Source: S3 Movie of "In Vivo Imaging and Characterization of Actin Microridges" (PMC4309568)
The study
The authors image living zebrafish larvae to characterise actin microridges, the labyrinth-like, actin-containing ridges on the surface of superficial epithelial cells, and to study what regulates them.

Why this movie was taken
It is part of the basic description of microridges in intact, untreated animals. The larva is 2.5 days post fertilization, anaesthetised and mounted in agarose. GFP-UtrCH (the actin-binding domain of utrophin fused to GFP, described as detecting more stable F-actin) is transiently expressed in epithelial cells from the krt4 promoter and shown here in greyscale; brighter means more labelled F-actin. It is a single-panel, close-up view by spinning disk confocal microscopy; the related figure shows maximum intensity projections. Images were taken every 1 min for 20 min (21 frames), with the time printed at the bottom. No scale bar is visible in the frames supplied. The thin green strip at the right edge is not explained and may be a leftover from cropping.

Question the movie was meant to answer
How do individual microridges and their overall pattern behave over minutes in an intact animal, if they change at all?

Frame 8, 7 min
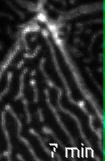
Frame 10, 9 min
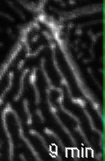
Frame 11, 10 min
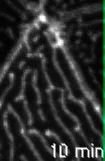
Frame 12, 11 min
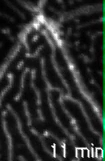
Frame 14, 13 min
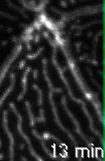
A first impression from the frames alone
Two ridges exchange parts through a temporary crosslink and then keep the new wiring. Seen: one interior ridge links to its neighbour at 8 min, and a branched arrangement persists through 11 min. After links are lost at 12-13 min, its upper part continues into the neighbour's lower part. Its old lower part starts at a free end and remains so to 20 min. This resembles reconnection of lines in a striped pattern: connectivity changes while direction and spacing hardly do. Inference: a crosslink may be the intermediate that lets the cell change topology without rebuilding the pattern.

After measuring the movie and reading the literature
Skin-surface ridge switches partner through a temporary link
In one event in one zebrafish skin cell, the upper half of an actin ridge joined its neighbour, stayed attached to both lower halves for about five minutes, then let go of its own lower half and kept the new connection; the paper's Figure 2C already colours in and arrows this same event.

What could not be tested comes first. There is no membrane label or 3D view, no drug comparison of link rates, and only one complete event in one cell. Whether the membrane folds themselves changed partner, and whether a crosslink is required, therefore remain open.

Microridges are long actin-filled folds on the surface of fish skin cells. The first reader saw one ridge join its neighbour, pass through a branched state, and end with its upper part running into the neighbour's lower part. The pixels support this. I measured the brightness at which two segments stay joined. The new link rises from 20-29 at 0-6 min, through a borderline 40 at 7 min, to 58 at 8 min, and stays at 52-66. The old link is 50-79 through 12 min, 23 at 13 min, and never recovers. Intact shafts score 47-79 and valleys about 15. Shifting the boxes and smoothing did not change the outcome. Both links coexist for five frames, and the new wiring lasts eight.

Several results narrow the claim. It is not a mutual exchange: the neighbour began with a free tip and afterwards the old lower half had it. The two ridges were already crosslinked lower down at 0-6 min, and the same ridge touched a third one at 4-5 and 10-11 min. Of four link episodes, one ended in lasting rewiring. Local direction (58-66 degrees) and spacing (14-16 pixels) hardly changed, but one event cannot show that the crosslink preserves them.

None of the four other movies opened shows the full sequence. In S1, by eye, a ridge tip passes to a neighbour. Measurement confirms the loss by the first ridge, but shows no rise in the link to the second, which later weakens. The remaining movies are too slow or too coarse.

The best explanation is ordinary merging followed by breaking at a shared branch. The change in the actin label is seen; the change in the fold is inferred, helped by the authors' SEM of other samples.

The finding is already in the source paper. Figure 2C shows this movie at 2 min steps, colours exactly these two ridges, and arrows the bend, the connection and the break; the text says bending, merging and breaking. Later work describes merging and splitting in many cells and cites a 2021 paper, which I could not open, for myosin-driven fission and fusion. What is left is the timing and a stripe-defect description, thinly supported, so I score it low.

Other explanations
1. Only F-actin labelling changed on fixed membrane folds (about 10%). For: no membrane marker. Against: upper A and G moved sideways to meet, the released stub became a dot, and the new link kept ridge brightness for over 12 min.
2. Projection or focus artefact (about 4%). For: the related figure panels are maximum projections with 0.4 micrometre steps. Against: shafts stay bright, change lasts many frames, drift is small.
3. Independent random joining and breaking, the branch having no causal role. Compatible with the main reading and not separable from 'the crosslink enables rewiring' with one event; favoured by 3 of 4 link episodes ending without lasting rewiring.
4. Myosin contraction as cause: untested here. The source paper found no blebbistatin effect on length and no phospho-myosin in ridges; Raman 2016 found myosin II needed for elongation and length.

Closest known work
Nearest, opened: PMC4309568 (source): same event, same two ridges. Left over: timing of coexistence, earlier crosslink, spacing measurement, topological wording.
PMC10238495 (2023; passages opened): merging and splitting 'similar to fusion or fission' of several microridges, with flow measurements; in the passages read it does not follow a partner change at one branch.
PMC4895443 (Raman 2016; passages opened): elongation by fusion, myosin II dependence; about length, not partner change.
PMC6704121 (2019; passages opened): branched Arp2/3-dependent F-actin network and interconnected ridges; structure, not rewiring.
PMC7535935 (2020; passages opened): keratins and ridge length; nothing on rewiring in passages read.
NOT opened: van Loon et al. 2021 Mol Biol Cell (not found by search; a guessed id failed). PMC10238495 cites it for myosin minifilaments promoting fission and fusion; it may well cover this.

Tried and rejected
Row-by-row peak tracking showed spacing but not connectivity; replaced by the boxed joining level. Skeleton junction counts are noisy, support only. My first reading of S1 as a clear repeat was downgraded after measurement: loss shown, gain not, and not lasting. S4 and S5 link tracking abandoned at their pixel spacing. Reciprocal swap rejected: one free end changed owner.

